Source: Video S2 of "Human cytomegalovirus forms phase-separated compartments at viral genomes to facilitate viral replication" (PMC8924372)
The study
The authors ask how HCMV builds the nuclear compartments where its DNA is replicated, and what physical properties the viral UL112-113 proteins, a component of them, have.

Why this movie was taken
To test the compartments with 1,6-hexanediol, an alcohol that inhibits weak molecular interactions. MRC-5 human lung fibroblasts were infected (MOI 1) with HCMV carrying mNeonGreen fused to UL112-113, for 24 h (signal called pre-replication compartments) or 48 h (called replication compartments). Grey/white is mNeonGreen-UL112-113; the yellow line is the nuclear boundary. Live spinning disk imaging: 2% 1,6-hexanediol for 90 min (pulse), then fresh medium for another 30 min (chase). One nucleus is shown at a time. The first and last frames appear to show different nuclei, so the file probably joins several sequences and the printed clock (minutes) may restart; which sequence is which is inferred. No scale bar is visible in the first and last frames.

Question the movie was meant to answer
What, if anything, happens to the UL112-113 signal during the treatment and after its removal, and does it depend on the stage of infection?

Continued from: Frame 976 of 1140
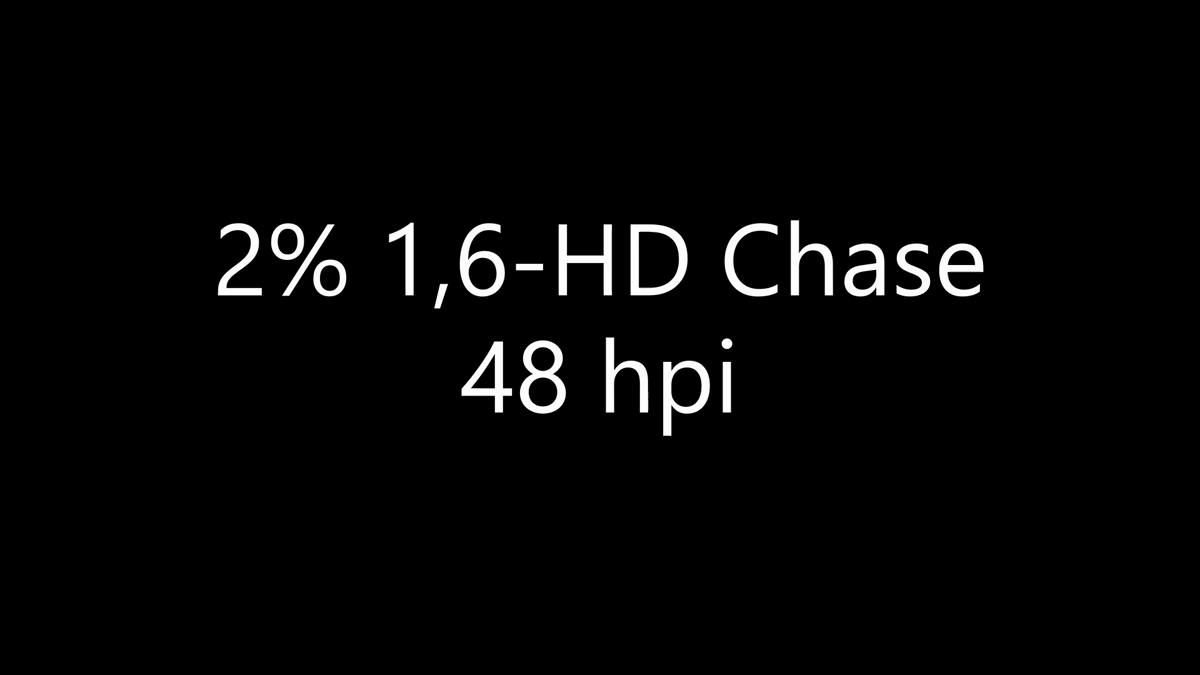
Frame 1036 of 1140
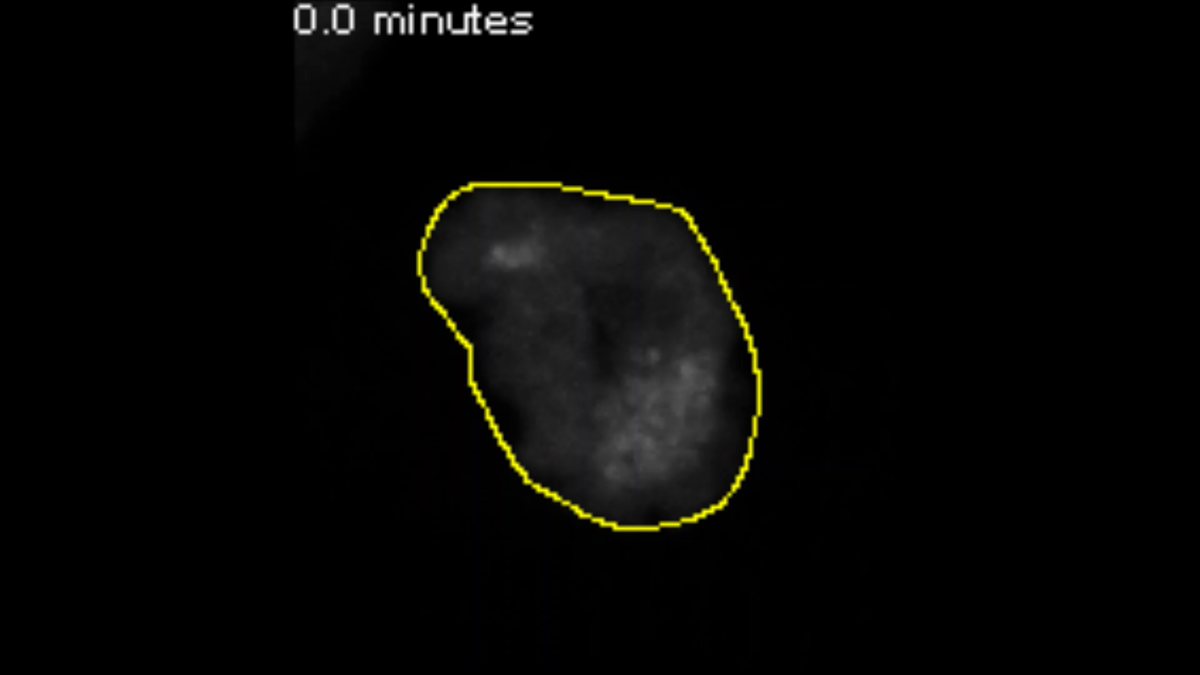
At the start of the 48 h chase, the UL112-113 compartment is still in its loosened state, so this is a baseline for recovery rather than recovery itself. At 0.0 minutes the protein remains enriched in one broad, grainy region with dimmer gaps and no sharp edge, beside a tiny focus. The granules could be clusters of UL112-113 on viral DNA that have lost the weak contacts packing them together, though this marker cannot show the DNA.

The smaller compartment survives as a short patch about as bright as the large one. The two were equally matched at the end of the pulse, and the enriched share of the nuclear signal is no higher now than then, so no return of UL112-113 is detectable during the medium change. The indented nucleus fits the same cell.

Diffuse UL112-113 is the larger part of the nuclear signal and provides an ample pool for recapture. The traced boundary leaves dark gaps around the nucleoplasmic signal, so my advice to judge compartment size against the nucleus needs caution.

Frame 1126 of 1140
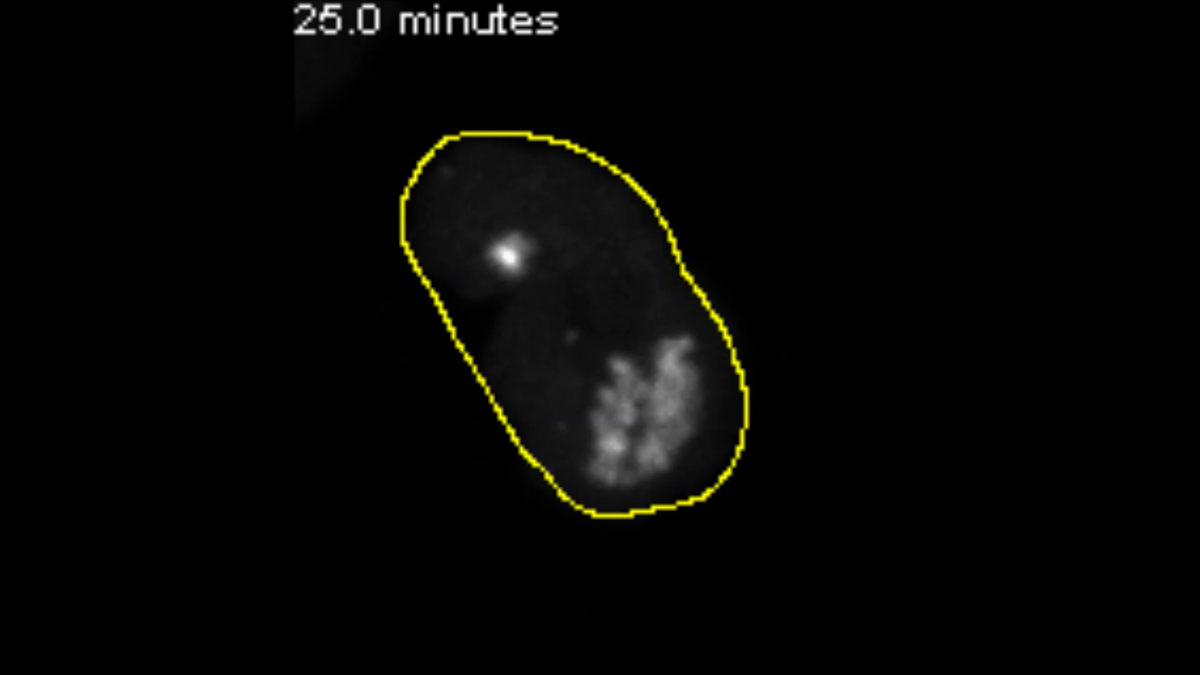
The 48 h compartments re-form at their old sites once hexanediol is removed, as expected if a surviving scaffold recaptures UL112-113. By 5 minutes the large region is sharper and brighter and the nucleoplasm about a quarter darker, although the nucleus has not yet changed in area, so dilution cannot explain the drop. The enriched share of the nuclear signal doubles from about 17 to 35% in those 5 minutes and reaches about 40% by 10 to 25, near the level before the drug, while total nuclear signal changes little. By 15 minutes the large region consists of dense, lumpy strands. Its overall extent hardly shrinks, so recapture and local condensation matter more than contraction of the whole network; focus could still sharpen the picture.

The smaller patch behaves differently, gathering into a compact body by 10 minutes that is very bright by 15, and whose side lobe is largely absorbed by 25. It may contain less DNA to resist rounding. Faint foci and arcs elsewhere at 5 to 15 minutes, one of them bright near the nuclear edge at 10, mostly disappear, perhaps as their protein moves to the main sites. Free UL112-113 may therefore condense briefly outside the old compartments, though without lasting.

The large compartment never rounds up, and by 25 minutes a cleft divides much of it into two arms. Separate DNA domains may be pulling apart, but the elongating nucleus could also have stretched or turned it.

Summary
HCMV UL112-113 proteins concentrate in membraneless nuclear bodies, probably through weak protein contacts combined with binding to viral DNA or its partners. At 24 h, two round bodies and several small foci sit in a moderate diffuse pool. Under hexanediol, the small foci are mostly gone by 15 minutes and the large bodies largely lost by about 30; their residues fade by 80 to 90. After washout, compact bodies form at two sites by 10 minutes while total nuclear signal stays nearly constant, which favours reuse of dispersed protein. Both are dimmer at 25 to 30 minutes, the smaller one partly returning at 30.

At 48 h, the compartments are larger and lumpier. Within 10 minutes of hexanediol they spread and dim, and their enriched share of the nuclear signal falls from about half to a quarter as the nucleoplasm brightens. A broad, grainy compartment and a smaller patch still persist at 90 minutes, with about a fifth of the signal. After washout, the share doubles in 5 minutes and nears its starting level by 10 to 15; the large compartment becomes dense strands and the smaller one compact and bright. A surviving scaffold, probably viral DNA, would explain this, but DNA is not labelled.

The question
The movie answers partly. In these nuclei, hexanediol disperses nearly all visible UL112-113 assemblies at 24 h (frames 91 to 361), but loosens and partly empties those at 48 h without dissolving them (661 to 931). Washout permits reassembly at 24 h, without regaining the original round bodies by 30 minutes (556), and re-condensation at the old sites at 48 h (1036 to 1126). Weak contacts therefore matter at both stages, with a larger resistant fraction later. Dependence on stage is suggested, not proven, by this movie: each stage is one nucleus, compartment size differs, and focus, saturation and nuclear deformation confound brightness. No untreated control is shown here, but the study's untreated time-lapse (Video S1) keeps its bodies over matching periods around 24 and 48 h, so their loss here is not ordinary turnover. A review by others and the same group reports high sensitivity of early compartments, resistance of mature ones, and reversal of most maturation changes when viral DNA replication is blocked (PMC9147375). The movie does not itself show whether the compartments are liquid.

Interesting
First, at 24 h one body returns where the last remnant of the large body lay, but the other forms in the opposite half of the nucleus, not at the original smaller body's place. Remnants or viral genomes may seed assembly, and protein can redistribute between seeds. I am moderately confident of the positions, because the nucleus deforms, and not of the seeds. Labelling viral DNA live, with z-stacks through washout, would test this.

Second, at 48 h two compartments in one nucleus recover differently: the small one becomes compact and very bright, while the large one keeps its extent, stays stranded and divides into two arms by 25 minutes. DNA content may set the resistance to rounding, and the arms may be separate DNA domains. The difference is clear, the cause a guess. DNA imaging, with a polymerase inhibitor to limit DNA synthesis, could test it.

Third, the 24 h nucleus shrinks strongly in the drug and re-expands after washout, yet the bodies grow during most of that expansion and dim only once it has levelled off. Dilution by swelling therefore does not explain the late dimming well; the smaller body's disappearance and return within 10 minutes points to focus, though real loosening is possible. Confidence is low. Three-dimensional volume and signal measurements through the chase would separate these.

